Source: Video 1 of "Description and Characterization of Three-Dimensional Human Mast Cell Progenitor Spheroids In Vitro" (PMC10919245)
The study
The authors digest human adipose, skin and lung tissue, and also use blood-derived cells, to grow primary human mast cells in medium containing stem cell factor (SCF). They describe the three-dimensional cell clusters in these cultures, which they call mast cell progenitor spheroids (MCPS), using dye staining, electron microscopy and immunostaining.

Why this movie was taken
It is the live-imaging part of that description. One representative spheroid from a human adipose culture was labelled for 30 min with 500 nM CellTracker Deep Red, a general live-cell dye and not a mast cell marker, shown here in greyscale. It was washed, put in fresh X-VIVO15 medium with SCF (80 ng/mL) and filmed by spinning-disc confocal microscopy in a live-cell incubator, one image every 10 min for 24 h. Single panel; scale bar 100 µm; elapsed time is printed at lower right (the last label reads 22-24 hr). Green arrowheads were added by the authors to follow selected cells; the title text is also an overlay.

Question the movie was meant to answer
How do the cells in and around a spheroid behave over one day in culture?

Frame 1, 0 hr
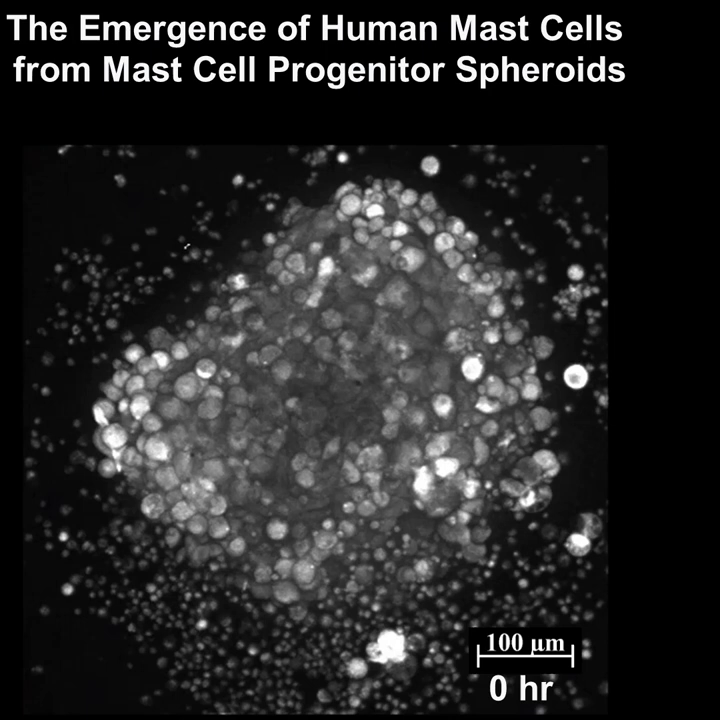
This is a living aggregate of human adipose-derived cells kept in stem cell factor, the ligand for the receptor KIT. In other work, KIT signalling keeps mast cells and their progenitors alive, drives their division and maturation, and promotes their migration. The authors propose that such spheroids are a niche in which progenitors mature before leaving as single mast cells. A day of filming can test whether cells move, divide or detach. It cannot prove identity, because CellTracker reacts with proteins inside any live cell and stays there, passing to daughters at division.

At the start the spheroid is already assembled, nearly 500 µm across. Rounded cells, many about 15–25 µm wide, crowd its margin, while the interior is a denser mass with indistinct cell borders. The core's weaker signal need not mean dead cells; 30 minutes of dye probably reached it poorly, and thick tissue scatters light. A few angular or elongated cells hint at adhesion or crawling. Near one edge, brightly labelled cells surround a large, dimmer rounded body, and a neighbouring group looks vacuolated, perhaps from stress or engulfment. Many bodies under about 10 µm lie outside, densest along one side; they could be small cells, shed fragments or both. One still frame cannot show whether the larger separate cells came from the spheroid.

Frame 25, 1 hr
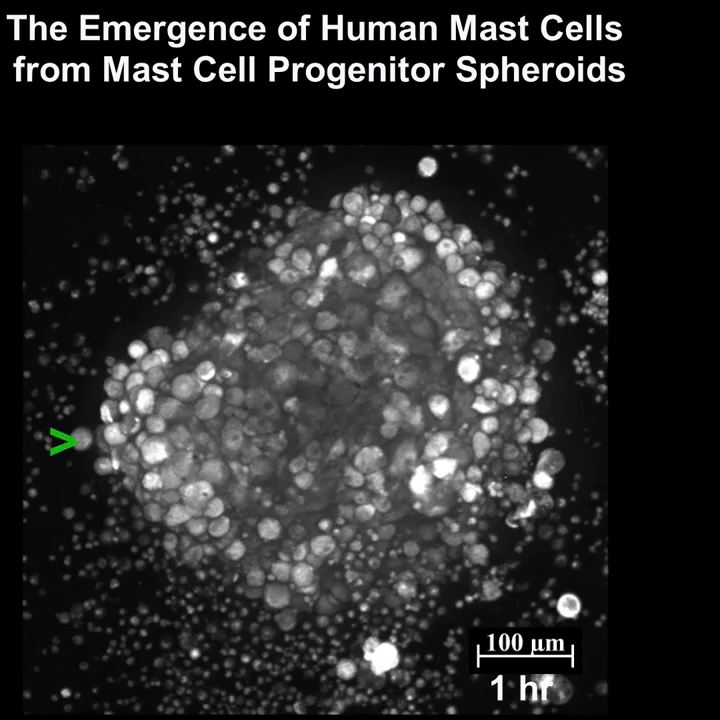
The spheroid's rim is loose while its core holds together. Late in this hour a cell about 20 µm across appears between two images, already whole and round, pressed against the margin. Ten minutes later it has shifted by roughly 20 µm, mostly along the rim, and a gap of a few micrometres separates it from its neighbours (arrowhead). The separation is seen, but not where the cell came from: it may have slipped off the spheroid's curved side or settled into the focal plane, so it is weak support for emergence.

Rim cells shift and swap neighbours, yet the bright group around the large dim body stays almost fixed, suggesting firmer attachment inside. Nearby, the vacuolated group comes apart into a crumpled, bright remnant, consistent with damaged or dying cells, and a bright cell shifts around a large dim one.

The isolated bright cell travels about 240 µm along the spheroid, steadily faster and always round, and a bright-and-dim pair beside it moves the same way before leaving view. Shared travel fits a current or rolling better than crawling, so distance alone is not evidence of migration. No division is clear.

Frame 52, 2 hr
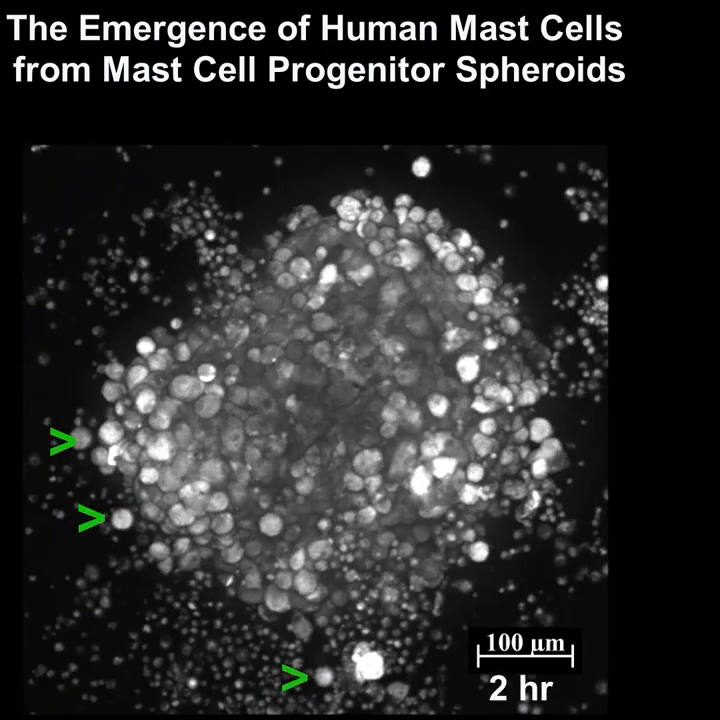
The rim keeps loosening slowly, but the three marked cells are not equal evidence of emergence. The first stays rounded and almost still just outside the margin, so it shows no sustained crawling. The second appears abruptly beside the rim as a bright, round cell and then hardly moves; it may have slipped off the spheroid's curved side, or simply settled into the focal plane. The third was already outside, next to a bright clump. Both shift the same way, and this cell moves about 20 µm while the gap between them widens only slightly, suggesting shared drift plus weak detachment.

The fast isolated bright cell is gone early in the interval, which fits loose material being carried away or out of focus. Small bodies gather into patches with cleared areas between them, probably by sticking together or by fluid motion. The core and the group around the large dim body hold their arrangement, and the crumpled remnant persists. No division is clear.

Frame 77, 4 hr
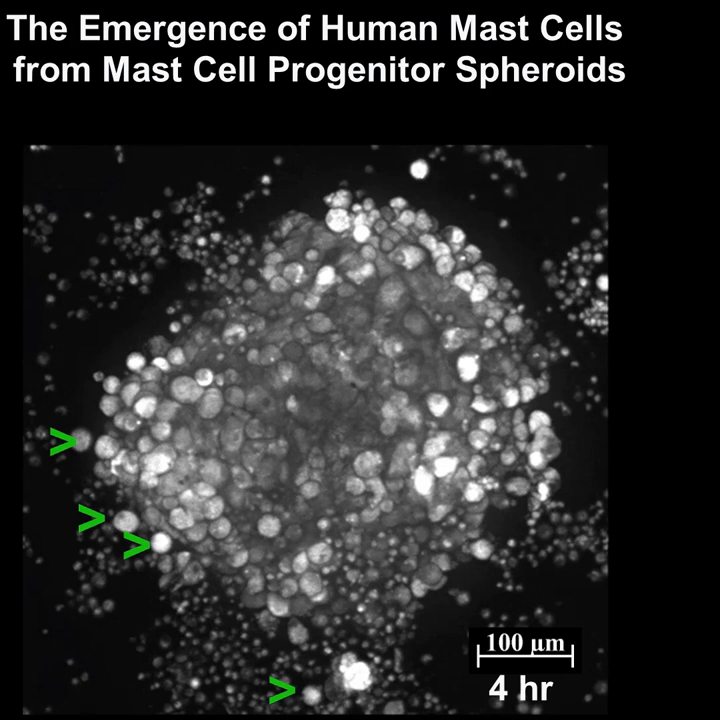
The outer cells are rearranging over a core that barely moves. Along the flank above the first marked cell, neighbouring rounded cells slide gradually the same way, some by nearly 20 µm, while a large oval cell just inside moves only a few micrometres. This suggests weak, renewable contacts at the surface and firmer adhesion deeper in. A squeezed, crescent-shaped cell between rim neighbours fits crowding, and pushing may contribute as much as crawling.

The newly marked cell appears abruptly at the edge, bright and round, then stays put, so release from the curved surface and settling from above both remain possible. The first two marked cells are nearly stationary. The lowest again travels with its bright clump, about 20 µm, now with almost no widening between them, which favours drift over active departure.

A small cluster of rounded cells drifts past without leaving the spheroid in view, showing that cells can also arrive from elsewhere. No division is clear.

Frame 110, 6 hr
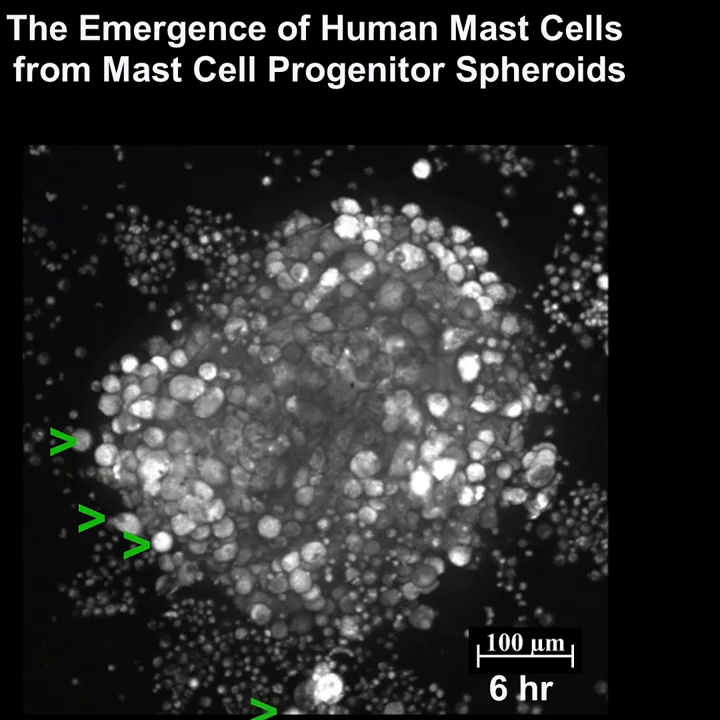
The spheroid keeps its core fixed while its outer cells move around it, but nothing here is a clear new departure. Along the upper rim, neighbouring cells slide together by about 10 µm as landmarks deeper in barely move, again suggesting weaker adhesion outside. A bright cell on the lower margin moves roughly 25 µm, mostly early, briefly loses its round outline, then stops. That fits a cell gliding over its neighbours and catching again on the surface.

On the flank beyond the bright central group, rounded cells give way to a large oval body with a dim centre and bright edges. One cell may be enclosing another, or be swollen or vacuolated; overlapping cells could look the same. Inside the spheroid, a narrow, curved cell straightens and is then lost among rounder cells, probably by rounding up or shifting depth.

The upper marked cells stay put, though the second now looks less round. The lowest reaches the field edge, but its clump travels a similar 30 µm, strengthening the case for drift. No division is clear.

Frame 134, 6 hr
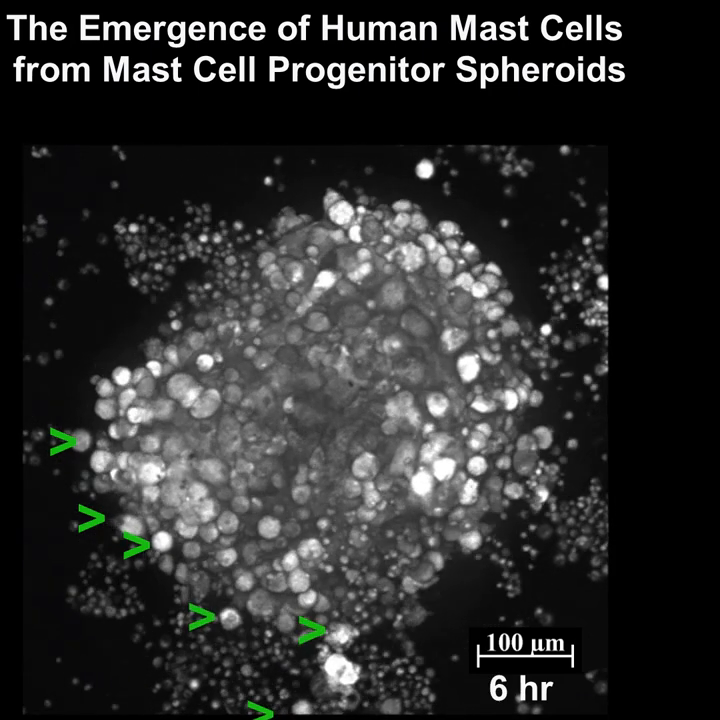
The spheroid gives its most direct view of a cell leaving. At the lower margin a round cell with a bright cap sits against a larger, dimmer neighbour, fades for about half an hour as if it had slipped in depth, then brightens in nearly the same place. In the last 10 minutes it steps about 25 µm out (left new arrowhead) and uncovers that neighbour. Nearby small bodies show no common movement that way, so uniform drift does not explain it; crawling, release of a strained contact or a very local push could.

The other new arrowhead marks something different. Loose granular material near the bright clump gathers and brightens into one compact, speckled body ringed by small bodies, shifting only 10–15 µm. It could be a dying cell or an aggregate, and no rim cell is seen to become it.

The bright clump, which had been drifting outward, moves about 20 µm back, and a bright cell on the far lower margin also returns by about 20 µm, so surface and drift movements reverse. On that flank, the dim-centred body now lies beside a separate round cell, so enclosure was probably overlap. On the upper rim, a bright round cell becomes crescent-shaped against a dimmer one, consistent with crowding. The core holds; no division is clear.

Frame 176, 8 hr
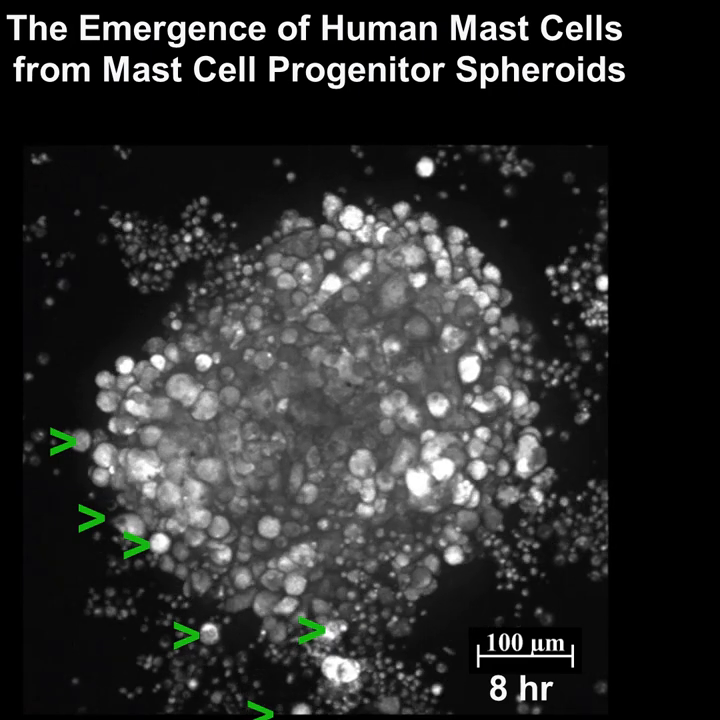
The cell that has just left the lower margin keeps going: it moves roughly 25 µm farther out, mostly early, and then slows, ending about 50 µm from its former seat in the rim. The bright clump stays almost still, so drift of the whole area cannot explain this. The cell's bright cap keeps nearly the same orientation over the first 20 µm or so, whereas rolling that far would have turned a cell this size by more than a quarter turn, and it briefly shows a small pointed projection. Crawling or gliding is therefore more likely than rolling, although the cell stays mostly round and a very local current remains possible.

By contrast, a small bright cell glides more than 200 µm along the opposite flank at a fairly even pace, most likely carried passively. Along the upper rim, the crescent-shaped cell and its dimmer partner travel together by about 25 µm, suggesting they adhere while sliding over deeper cells. On the flank, a brighter cell increasingly overlaps the dim-centred body, supporting contact or overlap rather than enclosure. The core holds; no division is clear.

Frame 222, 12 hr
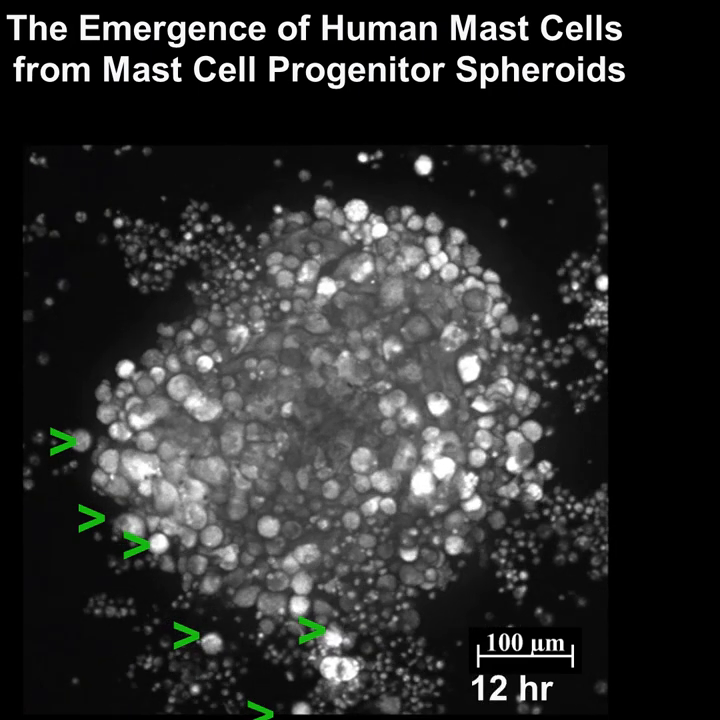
The spheroid's surface cells keep exchanging contacts, and their bending now looks reversible. On the upper rim, the crescent-shaped cell becomes rounded again as its neighbours shift. On the opposite flank, round cells separate from the large dim-centred body, one flattens into a cap against it, and a round cell again sits beside it. These changes fit soft cells squeezed together and then released, and further weaken the case for engulfment, though changes in depth could contribute.

The departed lower cell edges about 7 µm farther out midway, then swings back by a similar distance, so it makes no net progress away. The marked speckled body near the bright clump shifts outward by about 6 µm while the clump stays put; jostling by the surrounding small bodies could explain both as well as crawling. At the lower margin, a bright round cell now protrudes. It may be a rim cell that rounded up and slid outward, but it has not clearly detached. The upper marked cells and the core hold their positions. No division is clear.

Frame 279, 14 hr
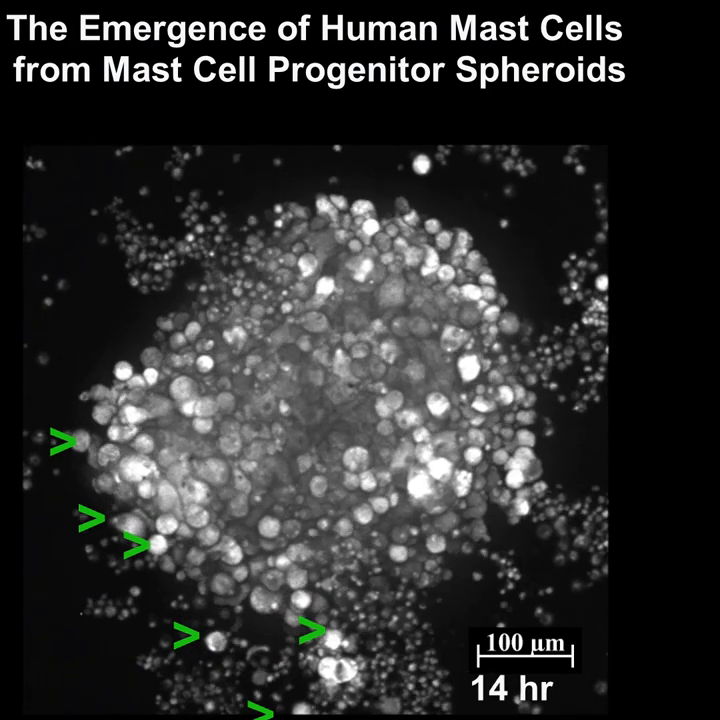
The spheroid now shows local tightening as well as loosening. On the flank below the bright central group, two bright rounded cells slide gradually inward together, the outer by about 15 µm and the inner by roughly 10 µm, while the bright group barely shifts. A dim, lobed group at that margin fades from view. Adherent cells may be pulling or settling inward together, although rotation or a change in depth could contribute.

Farther along the flank, bright cells repeatedly press around the dim-centred body, which elongates and turns among them, again supporting changing contacts rather than completed engulfment.

The departed lower cell shifts only about 5 µm, sideways along the spheroid rather than away from it, so its outward journey has stalled. The bright cell protruding nearby wobbles but stays at the rim: protrusion has not yet led to release. A slender, curved body that had lain near the bright clump for hours moves about 40 µm along the lower margin; it may be a cell remnant or a fibre, and it shows that local movement continues among cells that stay put. No division is clear.

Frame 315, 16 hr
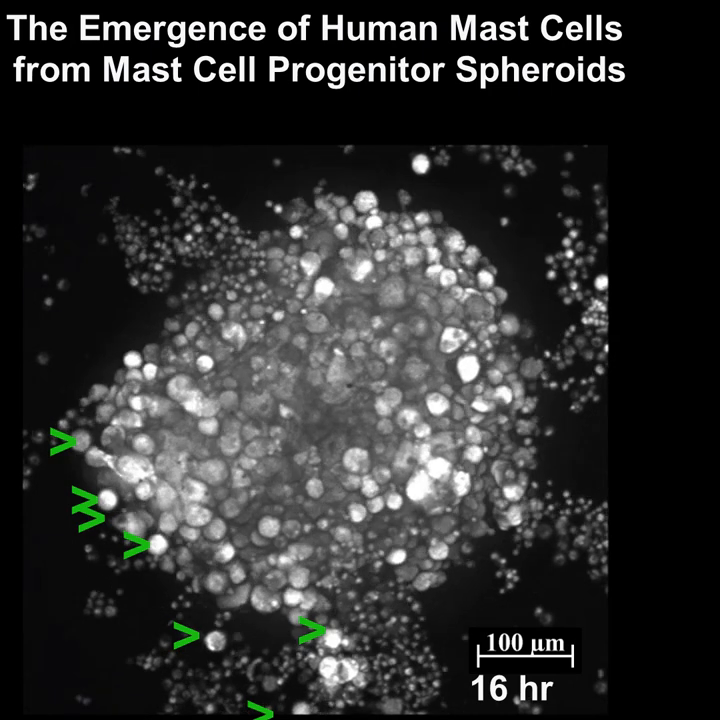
The spheroid yields another candidate leaver, though its release is not seen. Midway through, a bright round cell about 20 µm across appears abruptly beside the margin, just above the second marked cell (new arrowhead), and then hardly moves. As before, slipping off the curved surface or settling into focus fits better than sustained crawling. Just above it, late in the interval, a bright strand links a rim cell to the bright surface group. A cell may be stretching under traction, or being squeezed between neighbours.

On the upper flank, a large dim cell emerges among rim cells and a bright neighbour thins into an arc over it, again fitting soft cells under crowding. Farther along, the bright cells around the dim-centred body fade late, probably through loss of focus or rearrangement.

The departing lower cell pauses, and the nearby protruding cell eases back about 5 µm, so protrusion can reverse. The core holds; no division is clear.

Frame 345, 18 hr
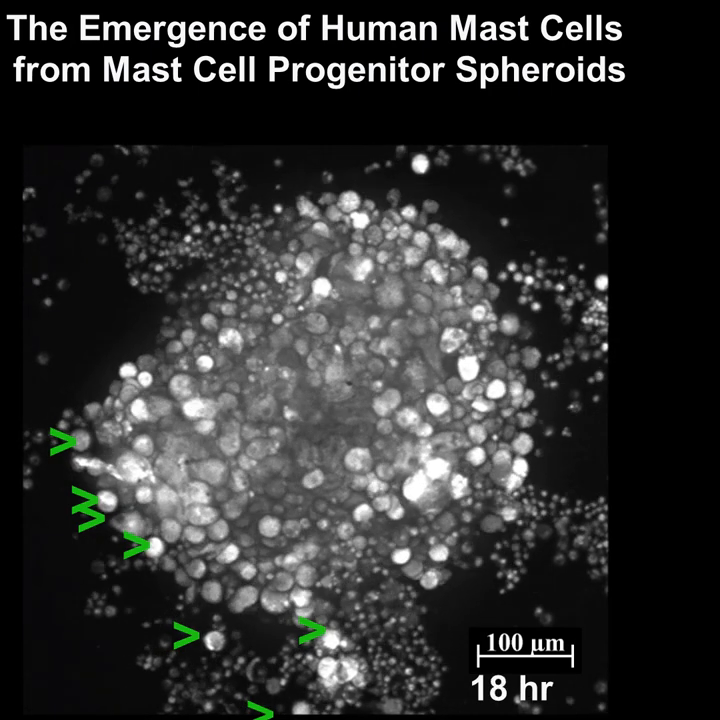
The spheroid's outer layer keeps sliding over a nearly fixed core, but no candidate leaver gets farther away. At the top rim, neighbouring cells shift the same way by about 10–20 µm, while bright cells just inside barely move. This again fits weaker adhesion outside. A dark gap beside one of those inner cells, already present hours ago, narrows and then sharpens again, so contacts there loosen and close repeatedly rather than tearing once.

Near the first marked cell, the bright strand now extends past the rim, and the rounded cell at its outer end is no longer distinct. That cell has probably stretched out into a beaded strand; traction, squeezing or damage could each do this.

On the opposite flank, a cap-shaped bright cell rounds up early and then holds its shape, another reversible deformation. Bright cells reappear against a dim body there, so their earlier fading was not lasting loss. A dim spindle-shaped cell becomes clearer inside this flank, possibly an adherent stromal cell, though the dye cannot identify it.

The marked cells hardly move. No division is clear.

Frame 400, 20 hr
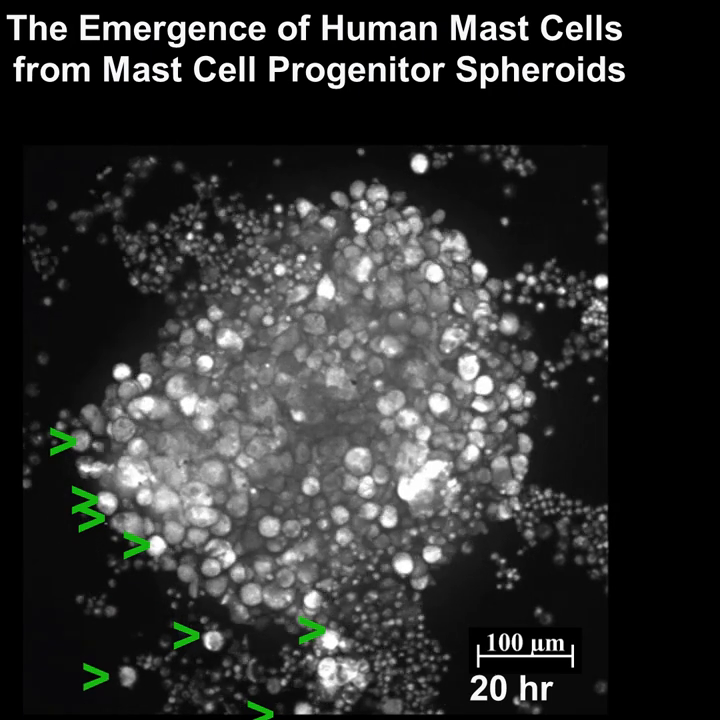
The spheroid's surroundings now include a cell making the longest outward journey of any marked candidate. A cell about 20 µm wide appears abruptly just outside the lower margin, creeps about 15 µm in half an hour, covers roughly 85 µm in three successive 10-minute steps of about 25–35 µm, then stops completely. Other marked cells and most small bodies nearby stay put, so bulk drift cannot explain it. It is roughly round with a slightly uneven outline and a small nub that persists after it stops, so no clear leading edge marks crawling. A faint body above the plane was carried through the same area just before, so a current remains possible. Its release was not seen.

Beside the large dim body, a cell that had looked lobed for hours breaks up into loose specks within about 20 minutes, probably dying by fragmentation; in other work, dying monocytes shed beaded fragments (PMC4490561). Two bright cells next to it press into one continuous band; saturated signal hides any border, so fusion cannot be inferred.

On the upper flank, a bright round cell becomes teardrop-shaped, probably gripping neighbours or being squeezed. The bright strand near the first marked cell keeps its length, beaded and dimmer late on. The core holds; no division is clear.

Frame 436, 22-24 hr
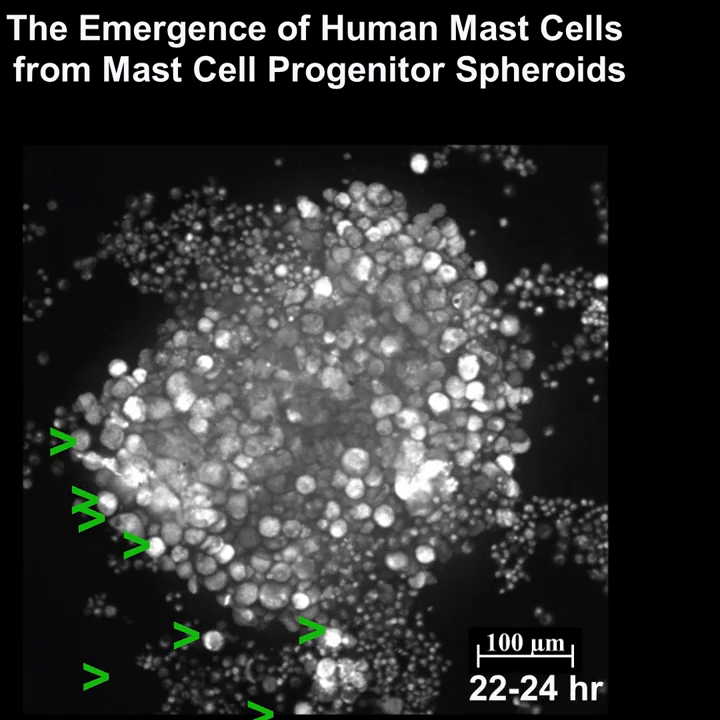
The spheroid ends the day with a fluid outer layer and a mostly stable core, but its farthest candidate leaver is lost. That cell disappears abruptly while other marked cells remain, which fits weak attachment and a current or change in depth better than sustained crawling.

Surface cells keep reshaping. The bright strand beside the first marked cell brightens and is continuous again, still attached at its inner end, so whatever stretched it has lasted for hours. The teardrop-shaped cell becomes blunter, another reversible deformation. At the top, a bright round cell gives way late to a cap over a dimmer neighbour, consistent with crowding.

On the upper flank, one bright cell becomes two in contact. This is not division: the same pair already lay side by side and overlapping in earlier images, and one cell has now slid out from behind the other. Nearby, a large dim cell carrying a bright wedge now shows a dark cavity, perhaps a vacuole or engulfed material.

Small bodies now form a continuous carpet from the outer patch onto the spheroid's upper flank, so it gains material from outside as well as possibly shedding it. Overall, the movie supports surface exchange and at least one observed departure; it does not establish how cells leave or that they are mast cells.

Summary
This spheroid behaves as a mostly stable core beneath a loosely attached outer layer. Image texture at the rim shifts about 2 µm every 10 min, against about 0.5 µm deep inside, suggesting firmer adhesion there. Rim cells slide in groups, swap neighbours and deform reversibly: one becomes crescent-shaped around 6 hr and rounds again by 12 hr. Five marked cells appear abruptly at or just beyond the edge, by 1, 2, 4, 16 and 20 hr, so their origin was not seen. One departure was: at 6 hr a lower rim cell steps about 25 µm out within 10 min, reaches about 50 µm by 8 hr, then makes no lasting progress. Another cell travels about 100 µm by 20 hr and is lost by 22–24 hr. The interior brightens by about half over the day while a free cell outside does not, so cells entering the plane or dye redistribution may contribute. Stem cell factor probably supports survival and motility, as in other mast cell cultures, but nothing here tests its role. No clear division appears.

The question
The movie answers the question partly. Outer cells clearly rearrange while the core largely holds (compare 0, 8, 16 and 22–24 hr). The 6–8 hr cell is the best evidence of leaving: it is seen in the rim, then free, while nearby bodies show no common drift, and it keeps its orientation as it moves on, arguing against rolling. But most marked cells hardly move once outside, one marked object is a granular body that condensed outside, and the reversing clump at 6 hr shows that drift matters. Departure of one cell is supported; active emergence as a general behaviour is unproven. In mouse mast cells, integrin-dependent adhesion is needed to move out of clusters (PMC10232366), which could be tested here. Mast cell identity and maturation are not addressed, because CellTracker labels any live cell.

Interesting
1. Small bodies, mostly under 10 µm, gather into patches, and one patch grows onto the upper flank by 22–24 hr. They could be small cells or fragments from dying cells. I am confident of the clustering, not its cause, since currents could collect them. Nuclear, annexin V and lineage staining would separate these.

2. A bright strand beside the first marked cell forms around 16 hr, becomes beaded and persists to 22–24 hr. It may be a stretched cell or a cell under traction. Confidence is low. Live actin and membrane labels, with depth stacks and a myosin inhibitor, would test this.

3. A cell beside the large dim body looks lobed from about 6 hr and breaks into specks within about 20 min near 20 hr, while two bright neighbours merge into one band. Fragmentation by cell death is likely; fusion or clearance is uncertain because saturation hides borders. A caspase reporter, a pH-sensitive dye and mosaic two-dye labelling would test these.

